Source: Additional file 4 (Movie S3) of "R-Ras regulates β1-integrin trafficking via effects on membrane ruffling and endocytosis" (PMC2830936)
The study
The authors express GFP-tagged forms of the small GTPase R-Ras in cultured cells and film them live, to test whether R-Ras affects the plasma membrane and the trafficking of integrins. Three forms are compared: wild type, constitutively active (38V) and dominant negative (41A, favours the GDP-bound state).

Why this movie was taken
It is one of three matching movies, one per form, of R-Ras localization over time. A Cos-7 cell, transfected for about 24 h, is imaged by widefield epifluorescence. Green is GFP-R-Ras; there is no second marker. Single panel, one image every 2 min for 20 min; no clock or scale bar in the frames seen. The caption for this file number says 41A, but the match between file and form is uncertain: it could be the wild-type or 38V movie, which have the same timing. Do not assume which form is shown.

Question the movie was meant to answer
Where in the cell is this form of GFP-R-Ras found, and does its distribution change over 20 min?

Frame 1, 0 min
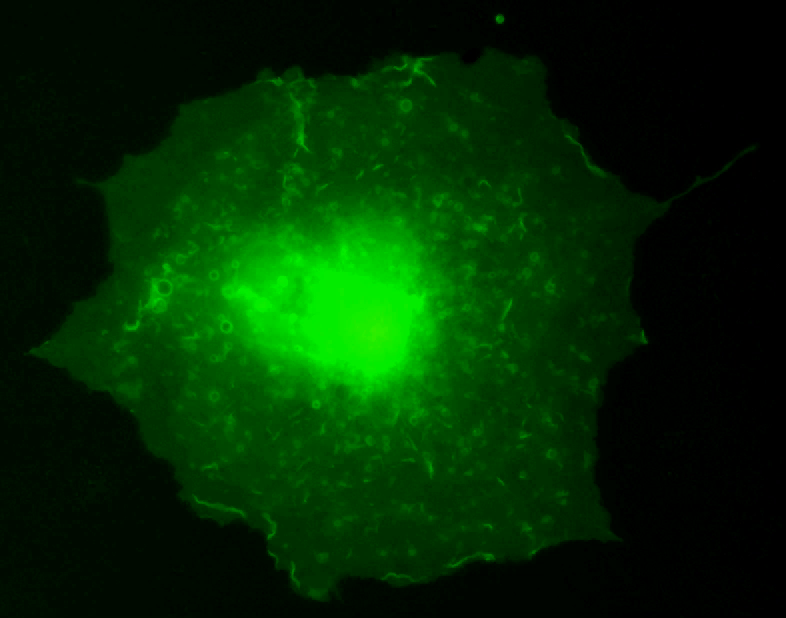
R-Ras is a small GTPase that switches between GDP- and GTP-bound states and, in its active form, promotes integrin adhesion and membrane protrusion. Lipid groups at its C-terminus hold it on membranes, so GFP-R-Ras reports which membranes carry the protein, but not whether it is active. The movie asks which membranes this form occupies and whether it moves between them over 20 min, as it might if it travels with trafficking integrins.

At the start, this well-spread Cos-7 cell has R-Ras on both its surface and its internal membranes. The plasma membrane gives a dim sheet out to the margin and along a thin process, probably a retraction fibre. Brighter wavy lines at the edge are probably ruffles, where folded membrane stacks up label. Inside, R-Ras coats the limiting membrane of many vesicles, the larger ones appearing as rings with dark lumens, like macropinosomes or enlarged endosomes; short curved elements are probably tubular endosomes or small surface folds. The strongest pool lies in the cell centre, consistent with Golgi and recycling endosomes, although cell thickness and near-saturation there hide its structure. The concave edges between pointed corners suggest a cell under tension between adhesions. One small oval indenting the upper margin is slightly darker than the open background beside it, so it is probably an opaque particle at the cell edge rather than bare substrate. One frame cannot show direction of traffic, or which R-Ras form this is.

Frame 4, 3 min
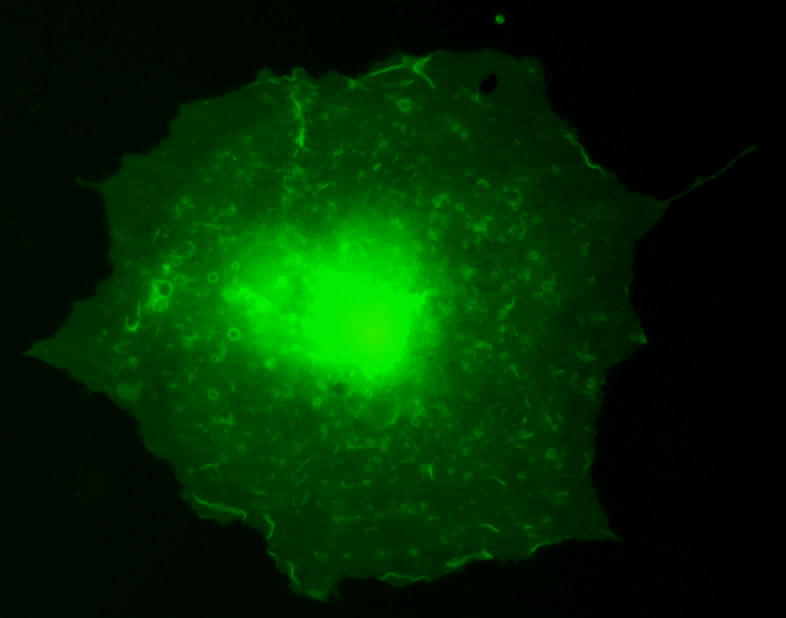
The cell takes a small opaque particle in from its upper margin while R-Ras stays on the same sets of membranes. The dark oval that indented the margin now lies wholly inside the lamella, about 1.7 of its own lengths away after one 2 min step, and the margin has closed behind it. It has kept its oval form and is as dark as bare background. A hole through the lamella would have to hold its shape while travelling, and a vacuole should give some signal from the membranes above and below, so a light-blocking particle on, in or under the cell fits better. If the cell spans 60–80 µm, it moved at roughly 2 µm/min, within the range of beads carried inward from fibroblast lamellipodia by actin retrograde flow (PMC5299216). Without an actin marker, that cause is a guess.

Nearby, the R-Ras-labelled fold at the margin has become longer and more continuous, as expected of an active ruffle. Inside, one ring-shaped vesicle has shifted slightly toward the cell centre, whereas several others barely moved and many small curved elements rearranged. R-Ras membranes are therefore mobile, but one short step does not establish net inward traffic. The central pool shows no clear change, though saturation could hide modest exchange.

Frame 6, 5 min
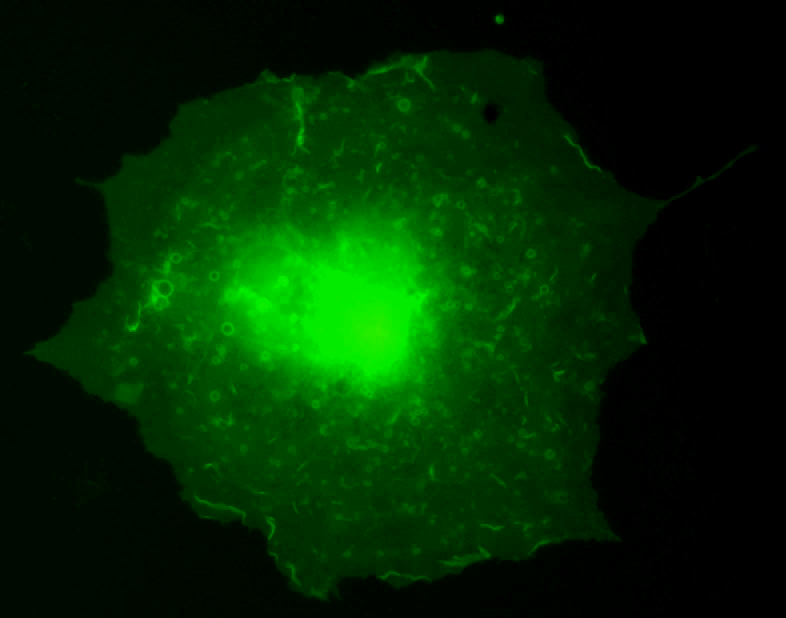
The cell carries the opaque particle farther inward while R-Ras stays on the same membranes. The particle has travelled another 1.4 of its own lengths in 2 min, almost straight away from the upper margin, which barely moved. It has turned by about 30° and its outline is softer, but it remains a compact dark oval without a labelled rim. Two similar inward steps in a row fit an object coupled to the rearward-moving actin cortex of the lamella. The missing rim gives no sign that an R-Ras-rich membrane encloses it, so it may be riding on or beneath the cell rather than sitting in a phagosome.

R-Ras vesicles show no common direction: one ring beside the central pool moves slightly outward, the large peripheral rings hold position, and the small curved elements rearrange within 2 min. This argues for local membrane turnover, with no visible redistribution of R-Ras between compartments.

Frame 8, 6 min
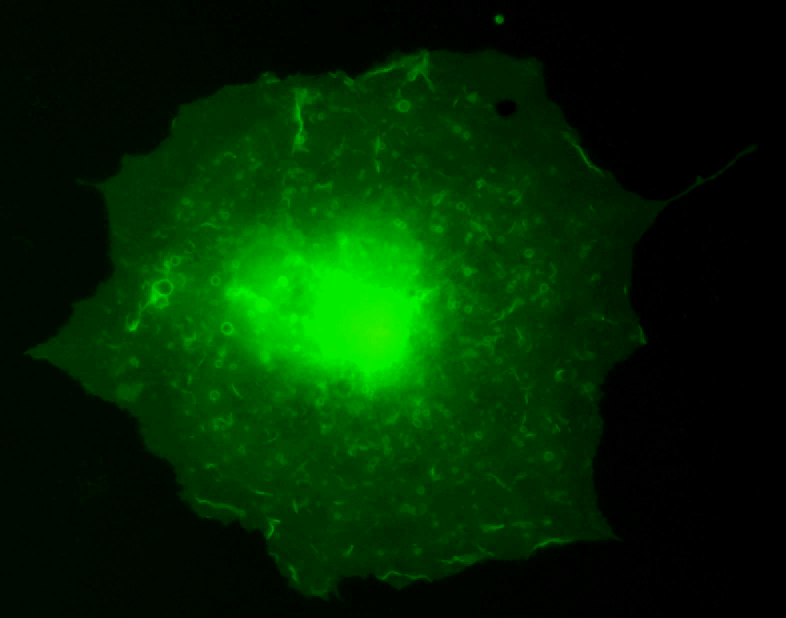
The particle leaves its inward course and moves mostly sideways toward the upper corner, by about 0.8 of its own length, while turning so that its long axis lies across its earlier path. Its size stays close to that of the earlier frames, so the apparent widening is mainly rotation of one oval body, not the opening of a gap. The slower, redirected movement suggests that its coupling to the cortex has weakened or that local flow changes direction farther from the edge; in fibroblasts, retrograde actin flow slows in the lamella behind the lamellipodium (PMC5299216).

R-Ras remains on the same membranes. The large rings hold position, while in the upper cytoplasm short pieces are replaced by a longer, radially aligned streak, either a tubular carrier or a surface fold. Folds along the lower margin also thin and lengthen, so ruffles keep turning over without visible exchange between the surface and central pools.

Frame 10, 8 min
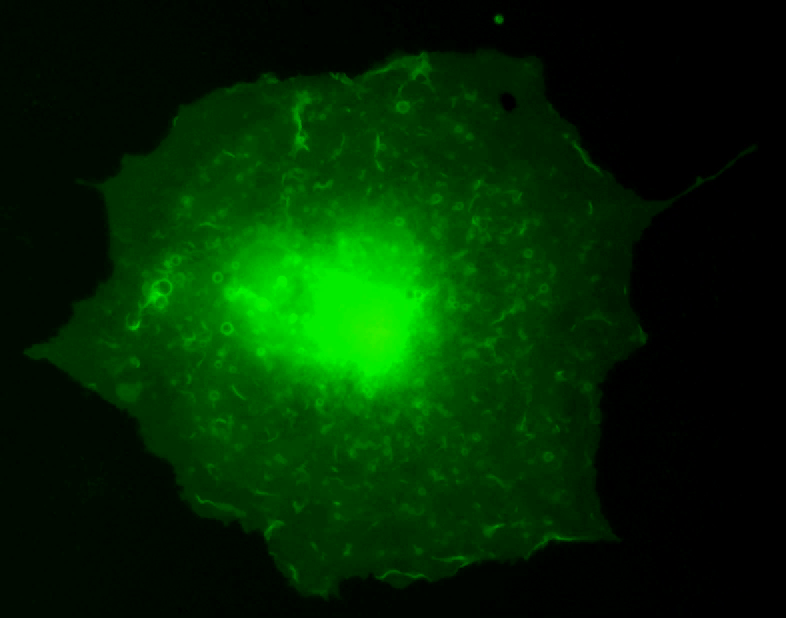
The cell keeps reworking its surface folds while the particle almost stops and R-Ras stays on the same membranes. The particle shifts only about 0.3 of its own length, slightly toward the upper margin, but turns by nearly 70°, which makes the same oval look narrow and upright. Turning in place fits an object held loosely at one spot, and argues against continued inward transport.

Beneath the bright ruffle at the upper margin, a straight R-Ras-labelled spur has given way to a curved arc. It could be a fold curling toward a macropinocytic cup, but no closed vesicle is visible. The radial streak in the upper cytoplasm has bent rather than travelled, so it is less likely to be a fast-moving carrier.

The large rings barely move, and small rings beside the central pool persist. Two more minutes therefore show local remodelling, without visible net transfer of R-Ras between surface and interior.

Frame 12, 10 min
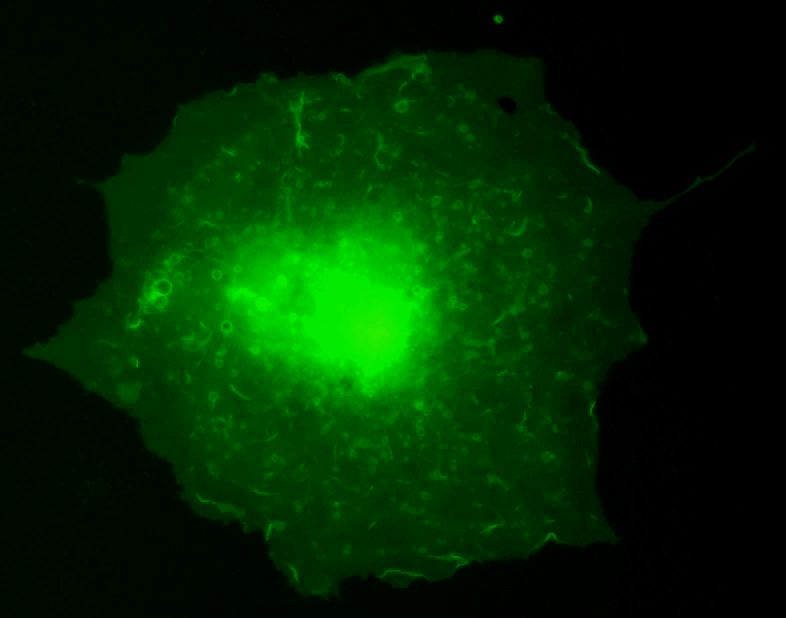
The cell keeps turning over its surface folds while R-Ras stays on the same membranes. Beneath the upper ruffle, the curved arc has shortened and broken up without leaving a new ring, so the macropinocytic cup suggested earlier probably did not close; the fold more likely relaxed back into the surface. The broad R-Ras-rich fold to its left has narrowed into a thin, branched ridge, while a new fold has formed along the right margin. Local actin assembly and disassembly probably drive these changes.

Near the left margin, the thin R-Ras-labelled thread that linked the vesicle cluster to a hook-shaped fold has gone, and a small ring sits close to where it joined the cluster. A retracting tubule or a relaxing crease would both leave this picture.

Between the ridge and the cell centre, two faint parallel threads are now clearer and longer. They could be tubular endosomes drawn out along microtubules or the two sides of a shallow fold; without a tubule or microtubule marker, either fits.

The particle stays put and turns by about 20°. The larger rings persist near their old positions, and the central pool shows no visible gain or loss, though near-saturation limits that reading.

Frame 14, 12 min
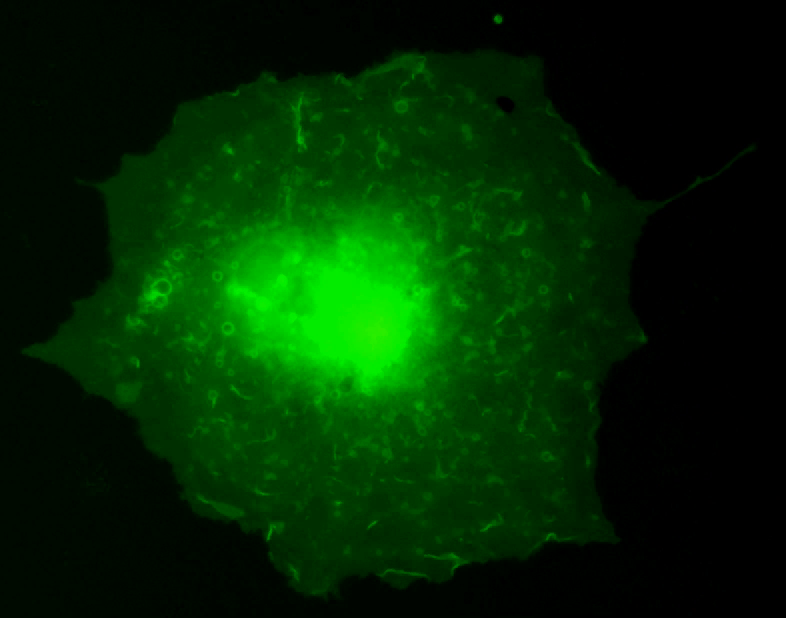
The cell goes on recycling its surface folds, while R-Ras stays on the same membranes. The fold that formed along the right margin by 10 min has shrunk to a short remnant, but a fainter second fold now lines the margin just beyond it, so ruffling on this side is continuing at a new spot rather than ending. The fold at the lower-left margin has broadened into a small sheet, probably a ruffle laying over. Near the left margin, the hook-shaped fold has spread into a diffuse patch after losing its thread to the vesicle cluster, probably also by flattening. Single folds therefore change within a few minutes, consistent with short bursts of actin assembly.

The larger rings beside the central pool keep their places, including one against a dark lumen on its right side, while smaller curved elements nearby are replaced or reshaped. Below the pool, a ring next to a dark, vacuole-like space is now distinct; it may have moved into focus rather than newly formed. The paired threads have become fainter, which does not settle whether they are tubules or a fold.

The particle neither travels nor turns. R-Ras shows no visible net shift between surface and centre.

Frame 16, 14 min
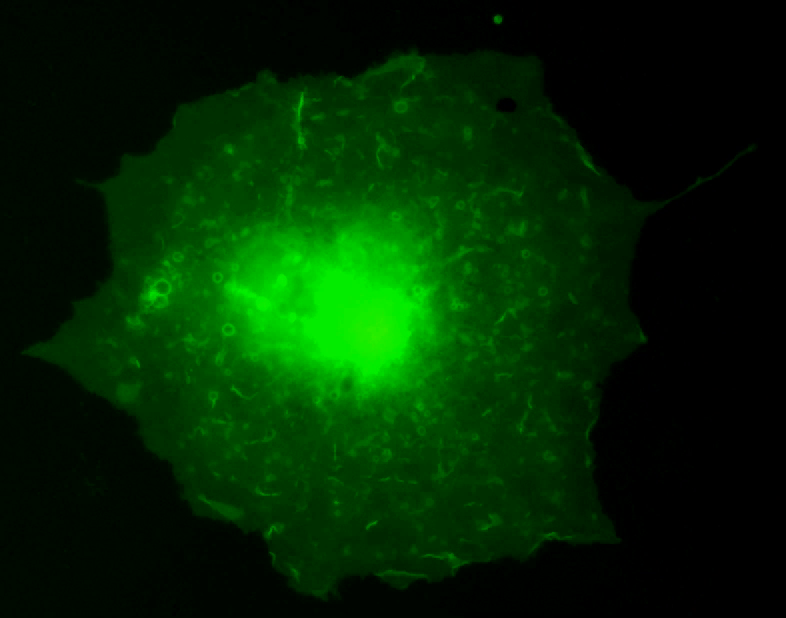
The cell keeps reshaping its folds and small R-Ras-bearing elements, while the larger vesicles hold their places. The ruffle at the upper margin goes on broadening from a line into a sheet, a gradual change already under way at 10 min, as expected of a fold laying over. On the right margin, the second fold has sharpened into a bright line bordering a new shallow inward curve, which suggests that the edge there is pulling back and piling up membrane. The ridge in the upper cytoplasm persists in place and is straighter, so it outlasts the first right-margin fold. The faint threads lie roughly in line with its inner end, which slightly favours a single crease in the surface over separate tubules.

Right of the central pool, one short element has lengthened into a thin streak, possibly an endosomal tubule being drawn out, while a bright crescent nearer the upper-right margin has faded. The ring below the pool persists, so it is a stable vesicle rather than a momentary focus effect.

The particle turns by about 35° in place. R-Ras still shows no visible net shift between surface and centre.

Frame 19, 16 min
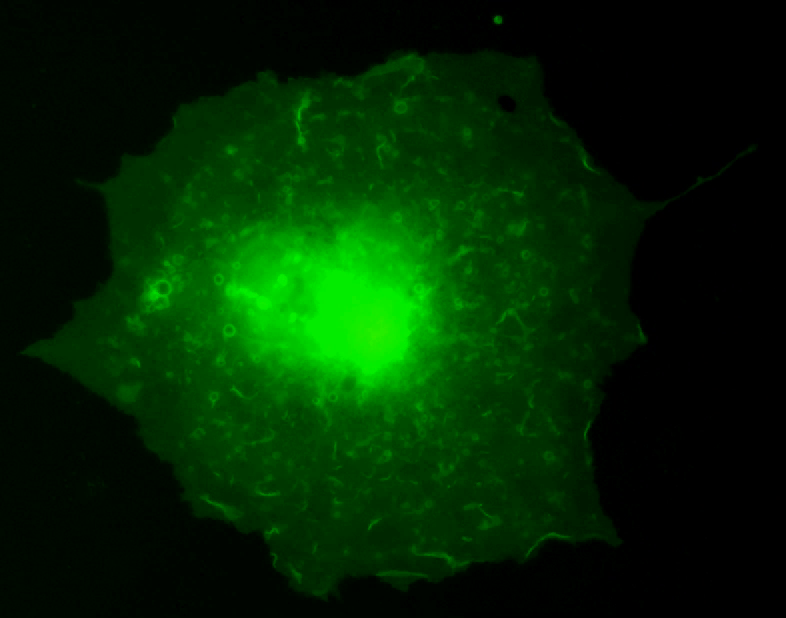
The cell keeps turning over its surface folds, while R-Ras stays on the same membranes. Along the lower margin, the fold near the right corner has lengthened into a smooth arc, and the small sheet at lower left has narrowed back to a thin line. That ruffle has therefore gone from line to sheet and back within several minutes, probably as actin support was lost and rebuilt. On the right margin, the second fold stays bright along the indented edge, so not every ruffle collapses within one or two frames.

The ridge in the upper cytoplasm has buckled and thinned in places but stays put, while the threads at its inner end have faded further. Their separate fates weaken the earlier idea of a single crease. Right of the central pool, a short element has become a longer, bent or branched one, which fits either a remodelling endosomal tubule or a surface fold.

The particle swings back by about 35° without travelling. The larger rings, including the one below the pool, persist, and R-Ras shows no visible net shift between surface and centre.

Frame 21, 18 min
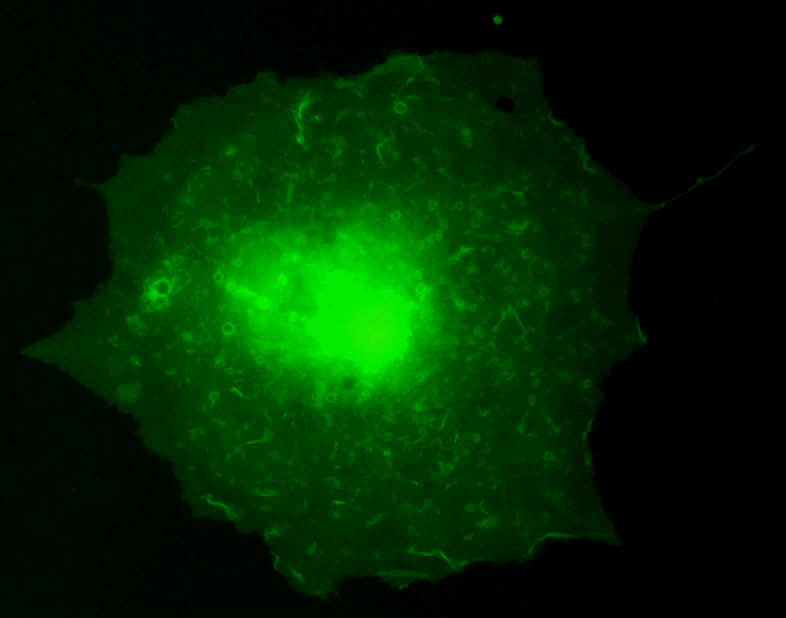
The cell keeps remodelling small R-Ras-bearing elements and surface folds around a set of larger vesicles that stay put. Beside the central pool, a ring with a short tail keeps both its shape and position, as expected of an endosome or macropinosome with an attached tubule, though a neighbouring fold could mimic the tail. The ring at the pool's right edge is clearer without having moved, which slight focus change or thinning haze could explain. Toward the left margin, the bright patch beside the large ring persists, with the small rings below it in place, while a curved membrane becomes clearer on the ring's other side; this could be a clustered vesicle moving in or coming into focus.

The ridge in the upper cytoplasm splays at its outer end, favouring a surface fold over a single tubule. The branched element right of the pool keeps both arms but starts to part at its bend, while the lower-right ruffle flattens against the margin. The second right-margin fold remains bright along the indented edge. The particle turns slightly in place. R-Ras shows no visible net shift between surface and centre.

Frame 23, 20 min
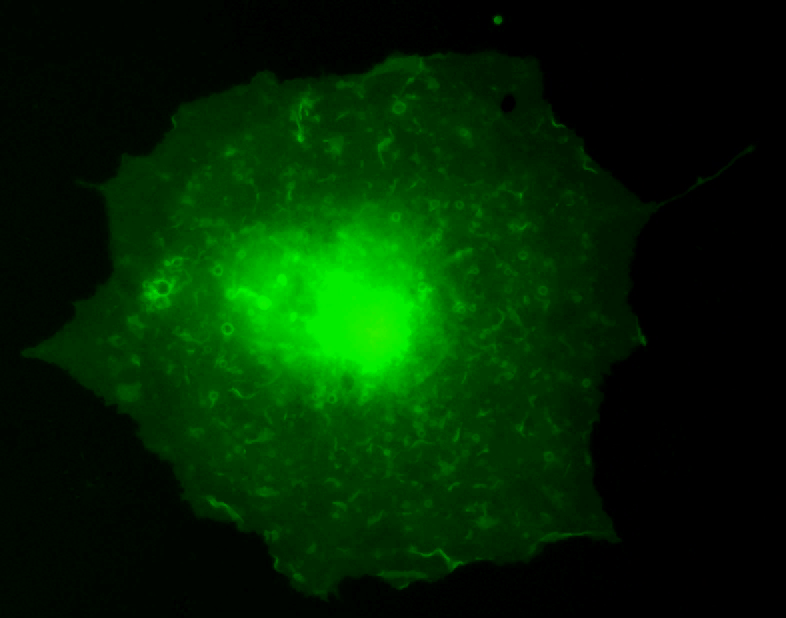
The cell ends the 20 min with R-Ras on the same membranes it started on, while the smaller structures keep remodelling. Toward the left margin, R-Ras-coated membrane now brightens on both sides of the large ring, with small loops on its outer side, while the smaller ring above it, present since the start, stays in place. This strengthens the idea of clustered vesicles, though fusion, budding and focus change cannot be told apart. Left of the central pool, a thick straight element has bent into a wavy one without travelling, probably a flexible endosomal or Golgi-linked tubule. The ring with a tail keeps its shape, so tail and vesicle are probably joined.

The ridge in the upper cytoplasm breaks up further, and the branched element right of the pool has come apart. The right-margin fold, bright since 14 min, fades while another brightens near the upper corner. The particle turns upright again without travelling.

Overall, this R-Ras form occupies the plasma membrane, ruffles, vesicles and a central pool, with no visible net redistribution: the surface sheet and the pool both end somewhat dimmer, so neither visibly gains from the other. Balanced exchange, or carriers faster than the 2 min sampling, would escape notice.

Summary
R-Ras is a lipid-anchored GTPase that marks the membranes carrying it. In this Cos-7 cell it lies on the plasma membrane, edge ruffles, ring-shaped vesicles, small curved elements and a dense central pool, probably Golgi and recycling endosomes. From 0 to 20 min the cell keeps its outline and pointed corners, probably anchored by adhesions, while its surface remodels. In the first two 2 min steps, a small dark oval, probably an opaque particle, moves from the upper margin about three of its own lengths into the lamella; it then veers sideways and, from about 8 min, turns in place. Ruffles turn over at different rates: a right-margin fold appears by 10 min and shrinks by 12 min, a second one beside it stays bright from 14 to 18 min and fades by 20 min, and the upper ruffle broadens gradually into a sheet. A ridge in the upper cytoplasm lasts throughout but is breaking up by 20 min. Larger rings persist with slight drift, while smaller elements reshape between frames. Near the left margin, a thread joining a vesicle cluster to a hook-shaped fold is lost by 10 min, and the hook flattens by 12 min.

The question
The movie answers the question partly. Every frame shows this R-Ras form on the surface, ruffles, vesicles and a central pool. The set of compartments does not change, although individual ruffles and small elements do. The plasma membrane sheet dims by 20 min, but so do the central pool (about 5%), the background and a fluorescent speck outside the cell, and the matching 38V movie dims as well. Bleaching or fading illumination therefore explains the loss better than transfer to the centre. The pool is near the display ceiling, so modest exchange cannot be excluded. With 2 min sampling and no organelle or integrin marker, the frames cannot identify compartments, follow fast carriers or test integrin co-transport. One cell of uncertain R-Ras form also cannot show what GTP binding does.

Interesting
1. The dark oval enters from the edge, keeps its size and oval form while it turns, and at the start is darker than open background. This points to an opaque particle rather than a hole through the cell. Its early speed, roughly 2 µm/min if the cell spans 60–80 µm, and its later stop resemble objects carried by actin retrograde flow, which slows behind the lamellipodium (PMC5299216). I am fairly sure it is a body, but unsure whether it lies on, in or under the cell, or whether R-Ras matters. Test: add fibronectin-coated beads and film with transmitted light and an F-actin marker, comparing R-Ras forms with GFP-only cells.

2. Larger rings persist and the left-margin cluster reorganises while small elements change quickly. The rings could be macropinosomes or late endosomes exchanging membrane through tubules. Persistence is clear; identity and fusion are guesses. Test: dextran pulse with Rab5 and Rab7 markers, imaged every second or so.

3. Ruffles recur along the same margins without advancing the cell outline, and lifetimes range from one or two frames to the whole movie. Local actin regulators or adhesions could fix these sites. Recurrence is moderately certain, the cause speculative. Test: film F-actin and paxillin in cells expressing each R-Ras form and in controls.

